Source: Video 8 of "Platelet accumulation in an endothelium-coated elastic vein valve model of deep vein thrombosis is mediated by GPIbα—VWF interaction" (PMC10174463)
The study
The authors build a microfluidic vein-on-a-chip to study deep vein thrombosis. A channel (300 µm wide, 120 µm high) holds a valve of two soft hydrogel leaflets; channel and leaflets are lined with human umbilical vein endothelial cells (HUVECs). Human blood is pulsed through the valve (0 to 120 mbar, 1 Hz, against constant backflow, 37°C).

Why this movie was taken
It tests endothelial stimulation. The HUVECs were incubated with histamine (10 µM, 15 min), which makes endothelium release its Weibel-Palade bodies (granules storing von Willebrand factor). Whole blood reconstituted with resting human platelets was then perfused through a "symmetrical" valve (both leaflets flexible, not equally) for a stated 5 min. Platelets are labelled with Calcein Red-Orange, shown in grey; the endothelium is not said to be labelled. Single panel; the printed clock runs from 04:01 to 10:02 min, and its zero point is not explained. Scale bar 100 µm.

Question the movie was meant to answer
After the endothelium is treated with histamine, do platelets deposit on the valve leaflets, and if so, on which parts (tip, luminal side, sinus side) and when?

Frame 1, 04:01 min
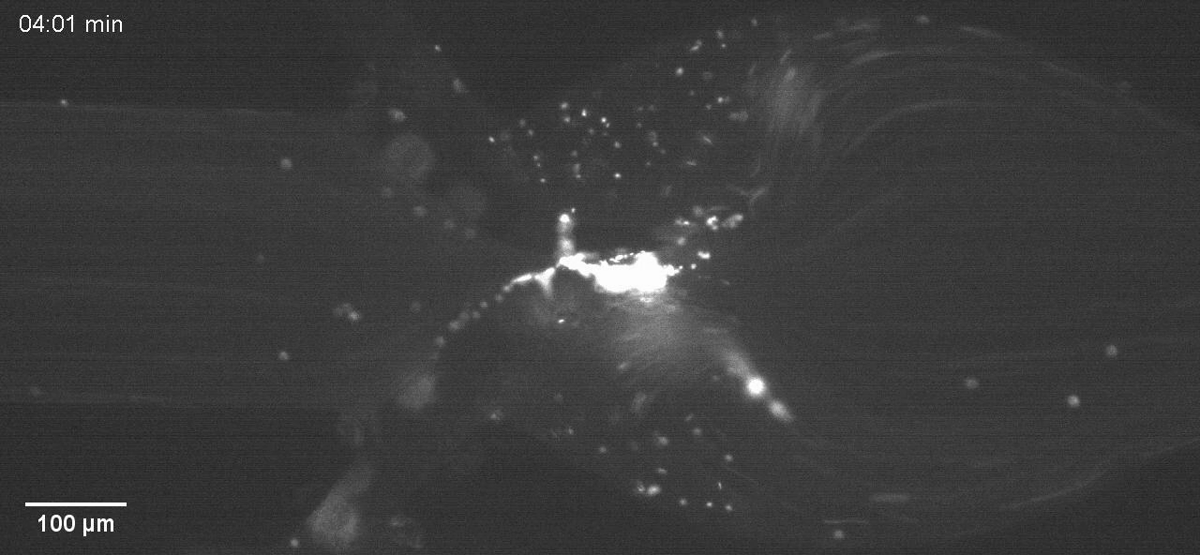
This device models a venous valve: two soft hydrogel leaflets covered by endothelium narrow the channel to a slit, and each shelters a pocket, the sinus, on its downstream side. Each pressure pulse should push the leaflets apart and let blood jet through, and backflow should bring them together while blood eddies in the sinuses. Resting endothelium normally repels platelets. Histamine drives Weibel-Palade bodies to fuse with the cell surface, and in other HUVEC flow experiments it releases von Willebrand factor (VWF) for about five minutes, in strings that recruit platelets (PMC8652131), through GPIb. The movie tests whether that is enough to start a thrombus on the leaflets, and where.

Deposition is already well advanced. A saturated platelet aggregate, roughly 110 µm long and 35 µm thick, occupies the tip region, probably on one leaflet, and platelets line that leaflet's luminal edge upstream like beads. Such a row would fit capture on VWF, but VWF is not imaged. A thinner cluster trails toward the sinus, while scattered single platelets lie over the leaflets or the channel wall behind them. Curved streaks downstream are platelets still circulating in blood. Without earlier frames or an untreated control, neither the onset nor histamine's contribution can be judged here.

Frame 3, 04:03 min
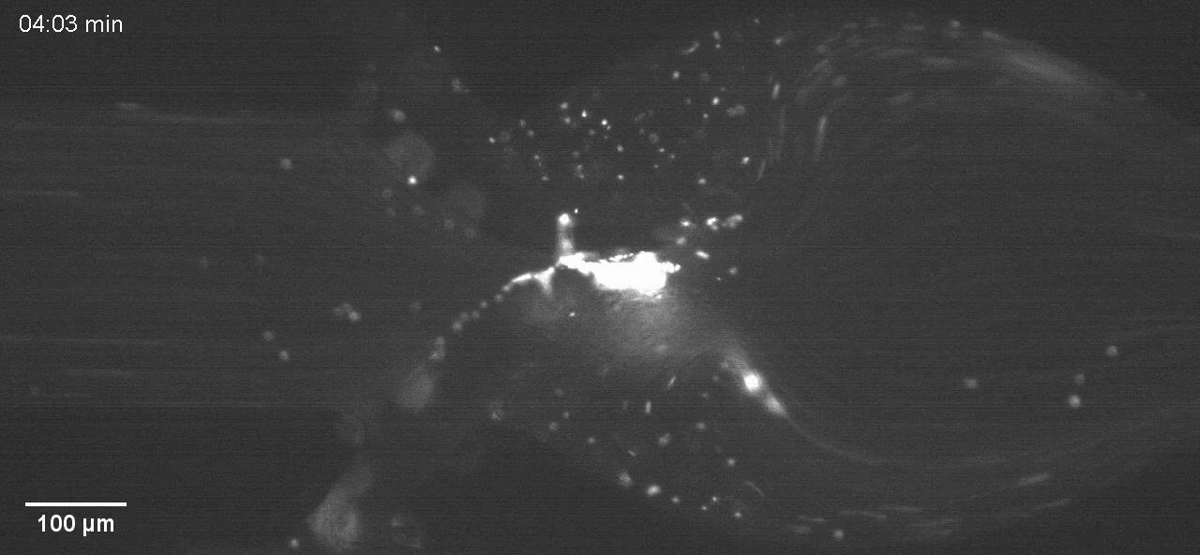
Blood is being driven forward through the open valve, and the tip aggregate holds its position and outline, as does the row of platelets upstream of it, so these attachments withstand the drag. In arterial-type thrombi such hold usually comes from integrin αIIbβ3 bridging platelets after GPIb capture; that may apply here, but neither is labelled. The cluster on the sinus side shifts by only about 5 µm, probably flexing with the leaflet or a tether.

Around this stationary mass, blood keeps delivering platelets. A hazy patch, probably a platelet-rich parcel or loose cluster out of focus, is swept along the outer wall of the opposite leaflet's sinus, about 90 and then 180 µm from one frame to the next if it is the same object. Because it can be followed, a complete 1 Hz pulse is unlikely to fit between frames; they may be about 0.1 s apart rather than the printed 1.3 s, which would put the parcel at 1–2 mm/s and all three frames within one pulse. Shorter streaks now suggest that this pulse is ending. Dots newly visible upstream cannot yet be told from platelets in transit, and no measurable growth occurs at the tip.

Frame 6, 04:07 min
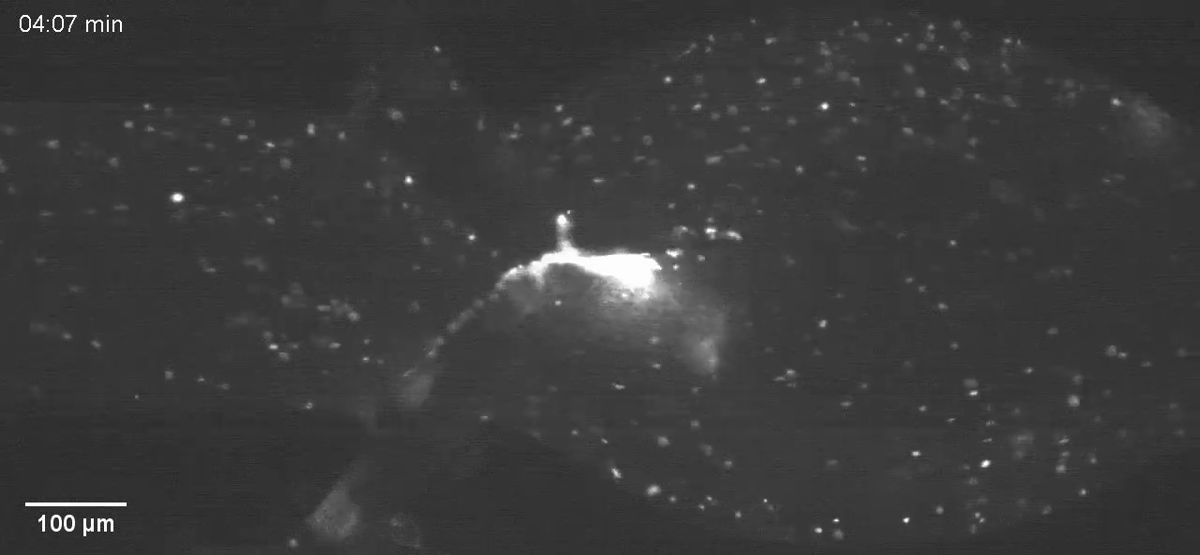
Forward flow through the valve has given way to weak backflow, so the blood's platelets, until now smeared into streaks, appear as separate dots throughout the channel and sinuses. Their sudden abundance is therefore not new adhesion. Individual platelets creep upstream by about 10 µm per frame, and the hazy parcel by the outer wall has almost stalled. They can be followed from frame to frame, so this is a continuous low-flow phase, not one pulse phase sampled repeatedly. It is probably the trough of a 1 Hz pulse seen at about 0.1 s per frame, with backflow near 100 µm/s; the pause of several seconds implied by the printed clock would not fit the stated pulsing.

With less drag, the attached material relaxes. The tip aggregate's downstream end retreats by roughly 20 µm, probably as its leaflet swings back, while the small platelet cluster across the slit shifts slightly toward the midline, as expected if the leaflets are closing. The sinus-side cluster recoils by about 50 µm toward the tip and blurs, strengthening the idea of a flexible tether, perhaps of platelets or VWF. The tip aggregate stays attached, and its narrower outline probably reflects changed orientation or focus; growth cannot be established.

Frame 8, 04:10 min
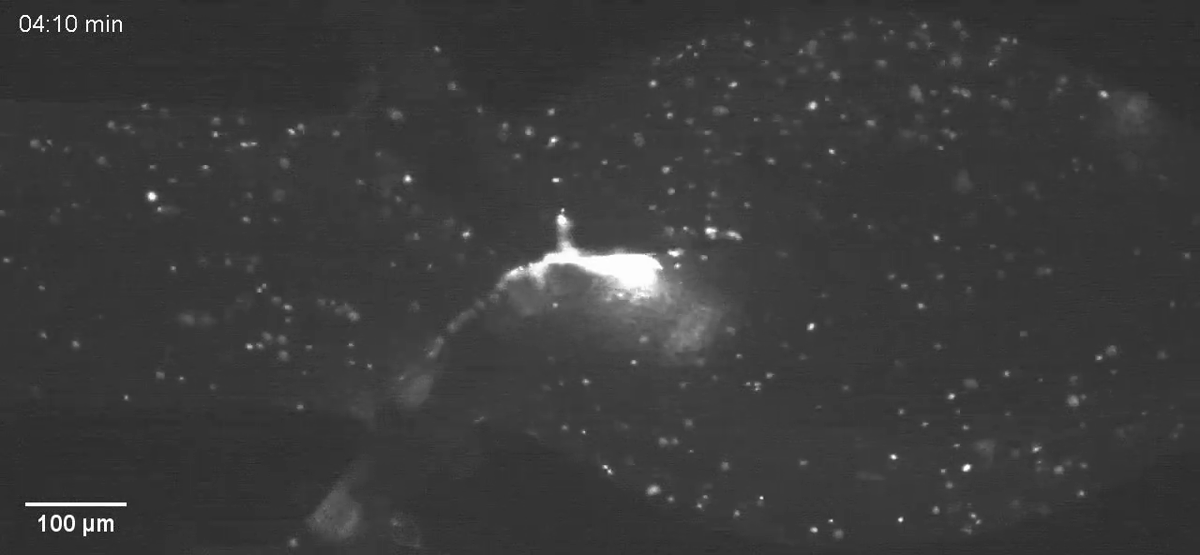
The valve stays in the trough of the pulse, and the residual backflow is dying away. Free platelets on both sides of the slit still creep upstream, but the step from one frame to the next shrinks from about 13 to about 8 µm, and their short streaks round into dots. This smooth slowing is continuous flow within one low-flow phase, not one pulse phase sampled repeatedly.

The trough separates bound from free platelets. The tip aggregate, its short projection into the lumen, the upstream row and the small group across the slit stay fixed while neighbours drift past. None visibly grows, as expected when little fresh blood arrives, although probably only a fraction of a second is sampled.

The sinus-side cluster moves another 25 µm or so toward the tip and becomes more diffuse. Free platelets beside it travel about as far upstream, so backflow could carry it passively; the earlier inference of elastic tether recoil is weaker than I suggested.

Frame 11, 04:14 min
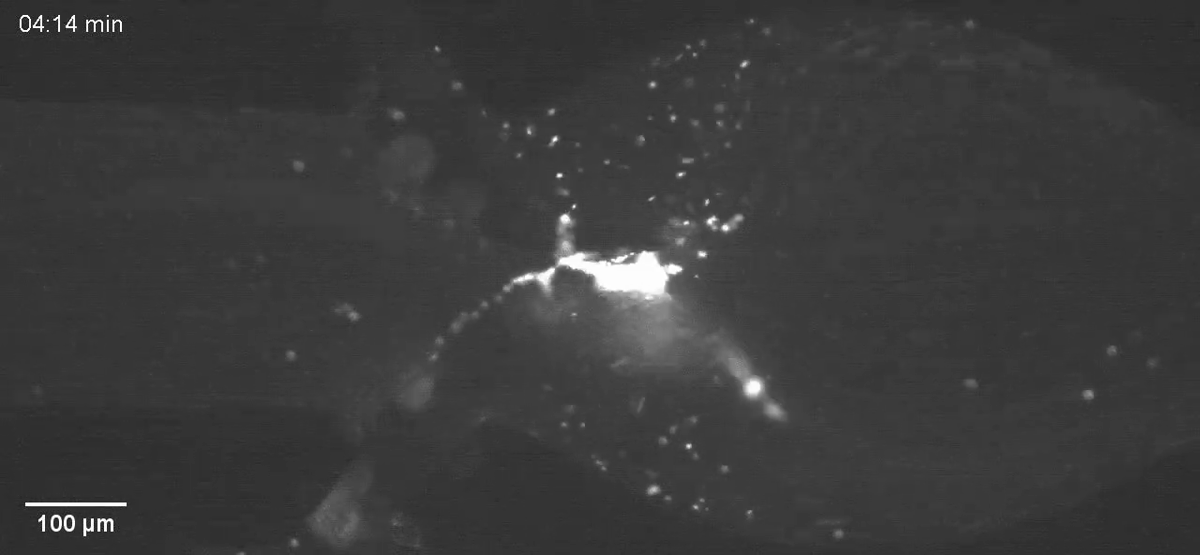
The next pulse drives blood forward again: within about two frames the free platelets in the channel and outer sinus smear from dots into faint streaks, and the hazy parcel by the outer wall is gone. Most dots seen in the trough were therefore unattached. The tip aggregate, upstream row, lumen projection and small group across the slit all withstand the returning drag. Dots also persist behind both leaflets near their bases. Some are probably adherent, while others become short streaks, suggesting sheltered, slowly circulating blood. One full flow cycle has now taken ten frames, which fits the stated 1 Hz if frames are 0.1 s apart.

The diffuse sinus-side cluster becomes a compact beaded tail again, about 85 µm farther downstream and within a few micrometres of where it stood in the previous pulse. Passive drift, which I favoured last time, cannot explain such a return; a flexible anchor to the leaflet or aggregate fits, though VWF's role remains a guess.

The aggregate's downstream end also regains the blunter, more ragged outline it had in the previous pulse, and its saturated area is almost the same, so load or changed focus explains the change better than growth.

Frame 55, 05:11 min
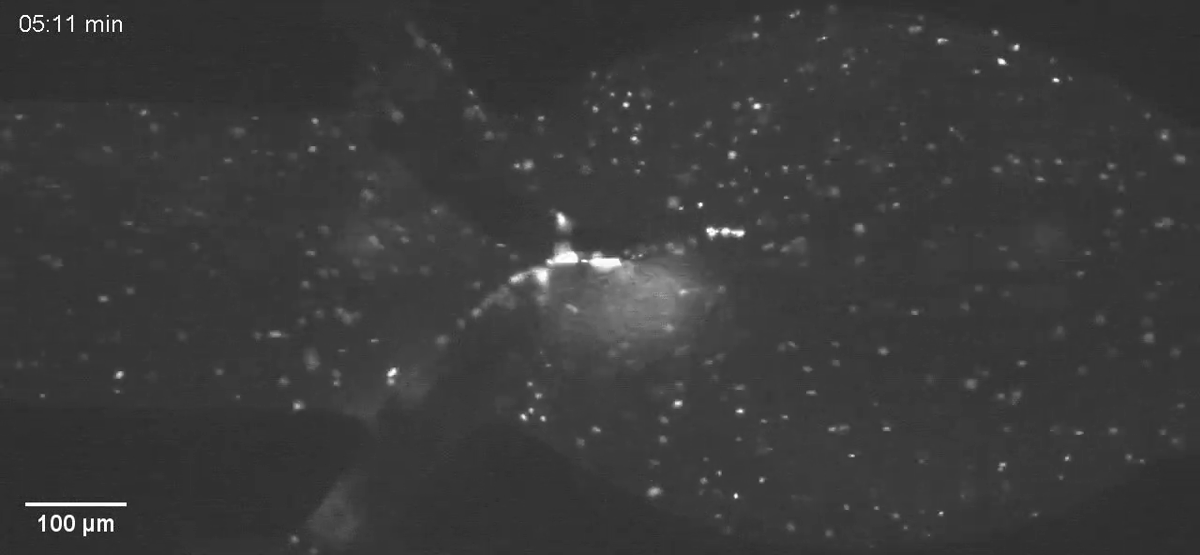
The tip thrombus drops out of view in a single step at 04:22, and the movie does not show how. Its saturated area falls from roughly 2,500 to 200–400 µm², leaving two platelet patches about 30 and 23 µm long, and the beaded tail on the sinus side vanishes with it. Free platelets that were nearly at rest are all replaced in the same step, so the movie jumps there to another recording after an unknown delay, and the focal depth may have changed. The thrombus may have broken off and embolised in the gap; in an earlier valve of this kind, one tip aggregate detached at 93 s (PMC7497694). A part now out of focus is the alternative. The upstream row and lumen projection persist.

Across the pulses that follow, up to 05:11, the tip hardly changes at matched flow phases, so neither shedding nor regrowth is caught. A broad haze on the leaflet's sinus side shifts outward in each pulse and back in each trough, probably as out-of-focus platelets attached to the moving leaflet. A faint row along the opposite leaflet is now visible, either new platelets or platelets newly in focus.

Near-stasis recurs every ten frames, which fits the 1 Hz pulse; the printed clock stretches it to about 13 s.

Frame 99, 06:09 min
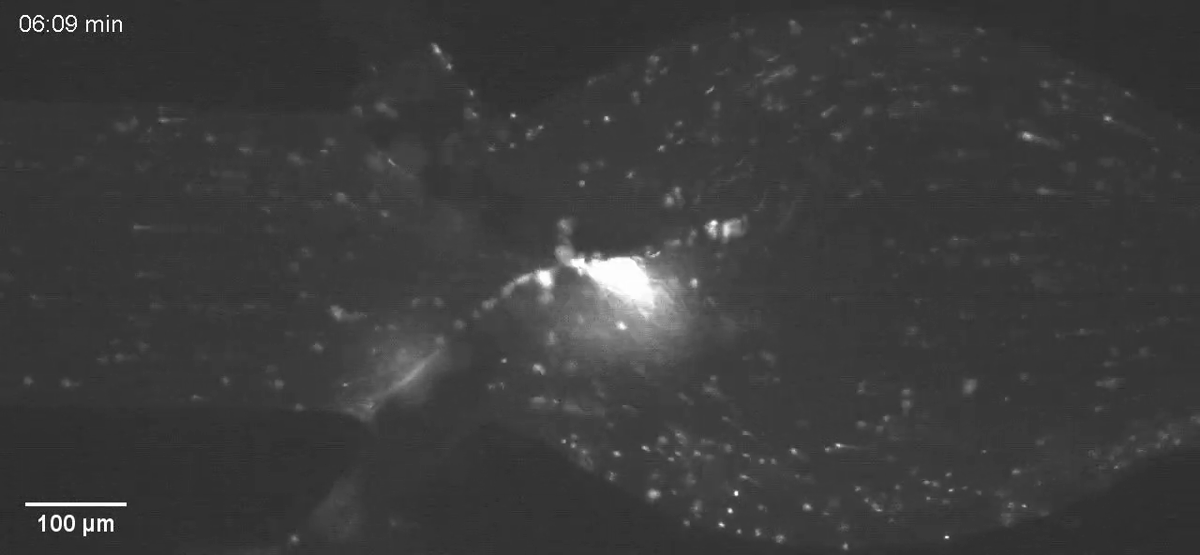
A dense tip thrombus is back, but its regrowth was not recorded: it appears complete at 05:41, in another jump between recordings. At the same near-stasis phase, the two thin patches left at 05:11 are replaced by one saturated mass about 85 µm long and 35 µm thick. Its luminal edge is flat while most of the added bulk faces the sinus, where flow is sheltered. Platelets may have built on the surviving base in the gap, helped by ADP and thromboxane as in other thrombi, or a ready-made aggregate may have lodged. The lumen projection dims in the same step, so a changed focal depth could contribute, and the disappearance at 04:22 is then less secure as embolisation.

Across the pulses recorded from 05:41 to 06:09 the mass does not grow. The haze beside it swings outward and breaks into curved streaks during flow, then returns toward the tip. It is probably loosely tethered platelets mixed with others circulating in the sinus eddy.

A new diffuse deposit with a sharp linear edge, on the same leaflet's luminal side near its base, becomes strong in the same step and then persists. The bead cluster across the slit has not clearly grown.

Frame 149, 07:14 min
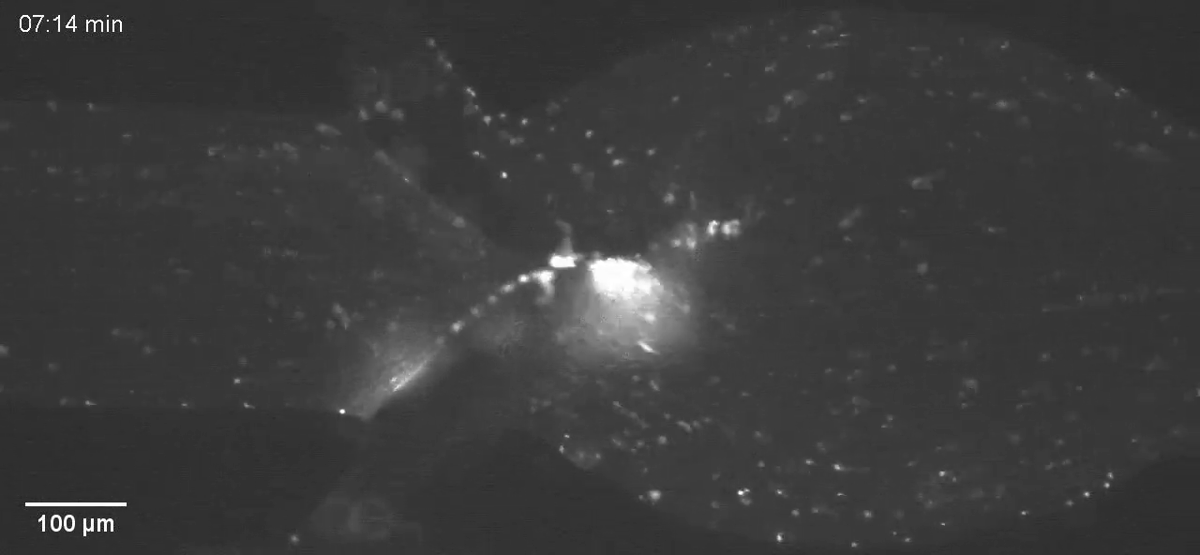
The dense core of the thrombus on the leaflet's tip is not growing: at the same low-flow phase its saturated area is about 15% smaller than at 06:09, although the rounder haze around it still reaches roughly 100 µm into the sinus. The main changes come at 06:46, where the recording jumps again. There the base of the lumen projection becomes a solid bright patch, a dimmer group appears beside the bright beads on the opposite leaflet, and a faint haze appears behind the thrombus-bearing leaflet. Platelets may have gathered at these sites in the gap, but so many changes in one step could also mean a shifted focal depth. The upstream row persists as distinct beads.

The mass is compliant. In each pulse it opens into a beaded luminal edge with two patches behind, while the haze shifts outward with curved streaks; in each trough it closes into one block. Because this reverses within every pulse, tilting or focus changes its apparent size strongly, and only matched phases can show growth or loss.

Across the slit, single platelets behind the opposite leaflet hold through flow. Deposition there remains sparse, perhaps because the leaflets differ in flexibility and local flow.

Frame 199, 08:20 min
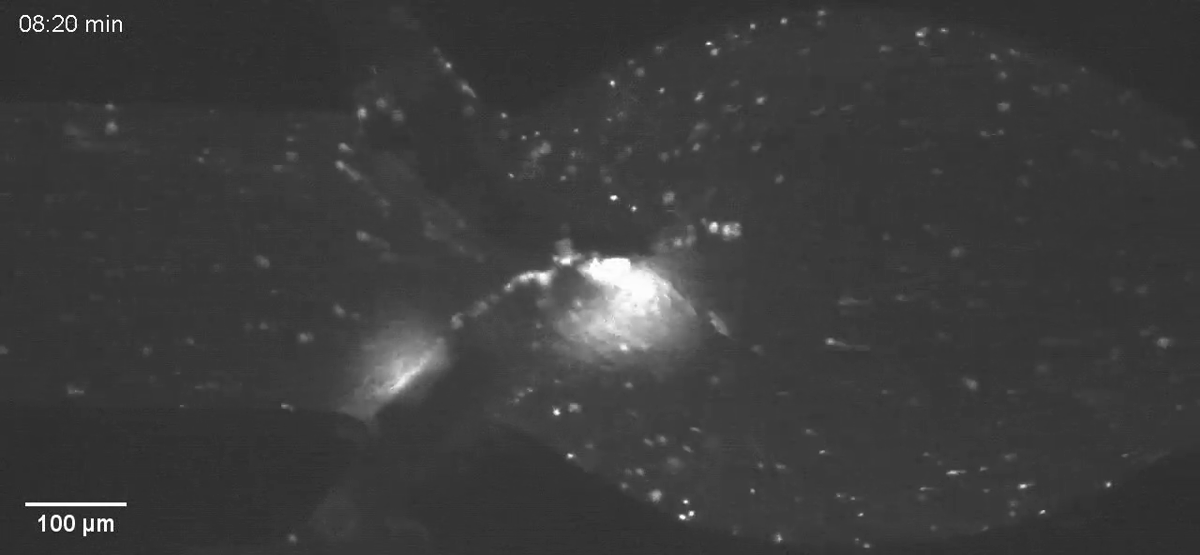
The thrombus first loses a piece and then reappears larger. Between 07:20 and 07:27, within continuous recording, a bright patch about 30 µm across at the aggregate's downstream end goes: it is present in one pulse, only a hollow remnant in the next, and nearly absent by 07:45. Platelets probably broke away there around valve closure, although no fragment is seen leaving and a move out of focus is possible.

At 07:52 the recording jumps, and the haze on the sheltered sinus side is now a dense platelet mass about 130 µm long, brighter in every flow phase. The deposit near the leaflet's luminal base is stronger too. Sinus recirculation probably helped platelets gather in the gap, with ADP and thromboxane retained around the mass, but capture of a ready-made aggregate or a changed focus could look the same. The solid patch at the lumen projection's base and the dim group across the slit vanish in that same step, so focus probably did change.

In each pulse the mass pulls away from a small patch fixed at the tip, swings outward and draws out a tail toward the outer wall; in each trough it returns whole. It is therefore coherent but loosely anchored, perhaps by VWF or fibrin, neither imaged. The opposite leaflet's bead group is little changed.

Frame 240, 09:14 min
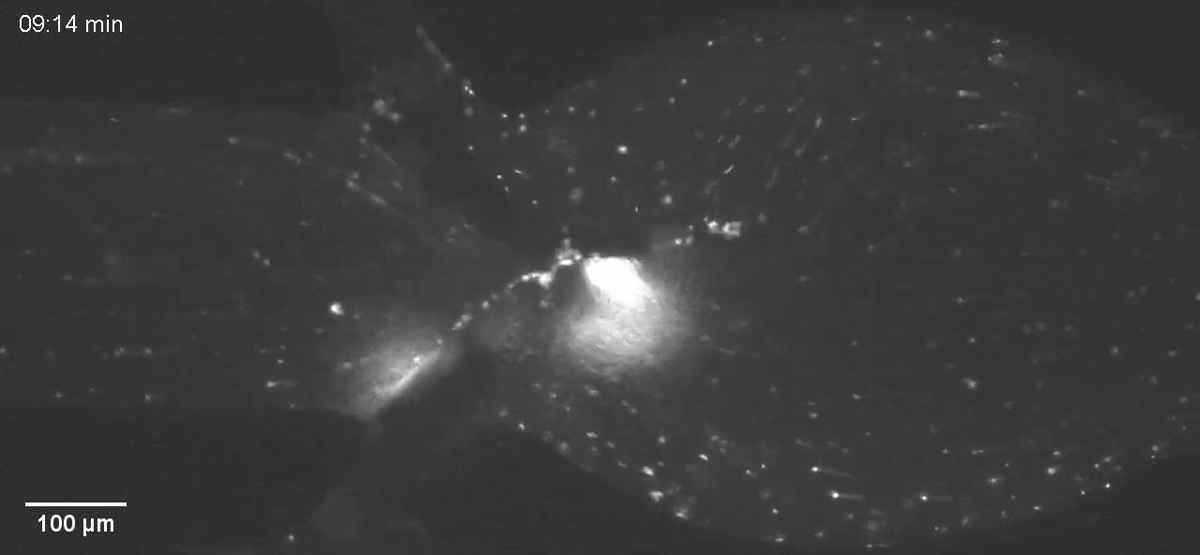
The sinus-side thrombus is consolidating more than spreading: its overall reach is similar to 08:20, but the dense platelet core at the tip is thicker. Part of this is seen as it happens, because at matched trough phases the saturated core enlarges by some 20% over the first pulses up to about 08:45 while the mass as a whole barely expands. Platelets may be packing in, though a small brightening or focus shift could add to it.

The stronger link to the tip is not seen forming. At 08:58 the recording jumps, and from then on, during faster flow, the mass still swings into the sinus but is joined to the tip by a broad, bright neck of platelets where a gap opened earlier. It returns whole at near-stasis, with no loss visible. So "loosely anchored" no longer fits well; new platelet bonds, and possibly fibrin or clot contraction (neither imaged), may have bridged the gap, although overlap in depth could mimic this.

A faint haze behind the leaflet, between its base and the mass, is visible as at 07:14 but was much fainter at 08:20, so it probably reflects focus more than new deposition. The luminal base deposit endures with little clear growth, and the upstream beads remain a thin row. The opposite leaflet's clusters hardly change despite sharing the same blood and histamine treatment, so local flow or leaflet flexibility probably helps decide where platelets accumulate.

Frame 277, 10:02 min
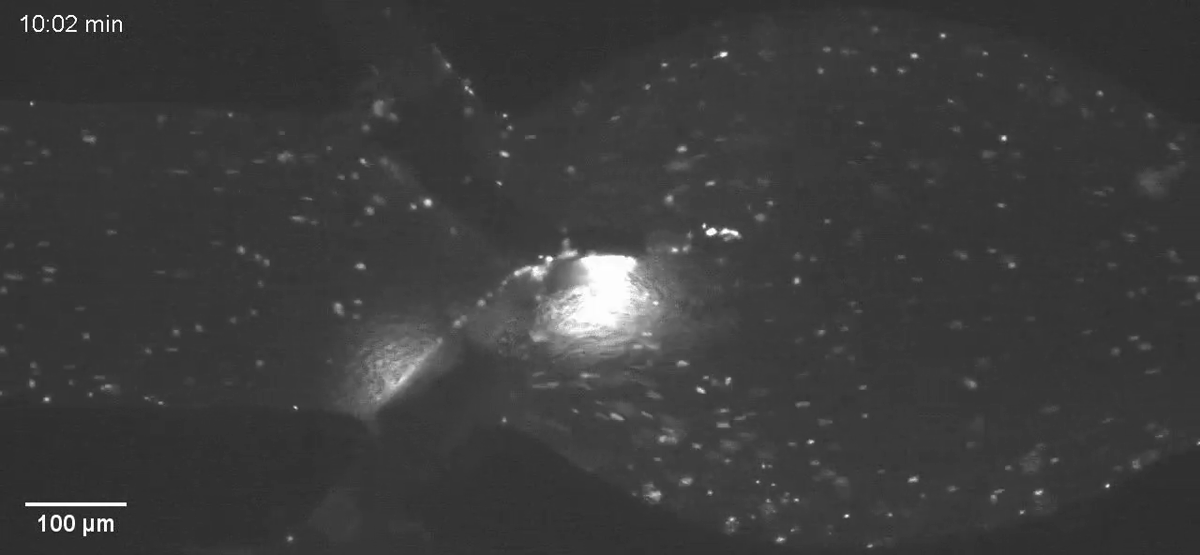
The sinus-side thrombus is now one coherent, deformable body that stays attached to the leaflet tip through every remaining pulse. At full flow its outer part swings into the sinus, drawing out a thick, bright neck of platelets. Within three or four frames of slowing, probably under half a second, it folds back whole against the tip as a mass roughly 120 µm long. The neck does not part as it did at 08:20, supporting stronger platelet-platelet bonding, perhaps with fibrin, which is not imaged. Platelets curve past its outer fringe in flow and drift back along its sinus face as flow slows, so the eddy probably keeps bringing platelets to it. Yet at matched flow phases the saturated core is no larger than at 09:14 beyond pulse-to-pulse variation, so no growth is resolved over these last pulses.

The luminal base deposit fades in every pulse and returns in every trough, so leaflet movement modulates its brightness without clear gain or loss. The opposite leaflet's beads stay sparse.

Platelets thus deposit on the histamine-treated valve, mainly at one leaflet's tip and sinus side. Onset precedes the movie, and without an untreated control histamine's role stays unproven here.

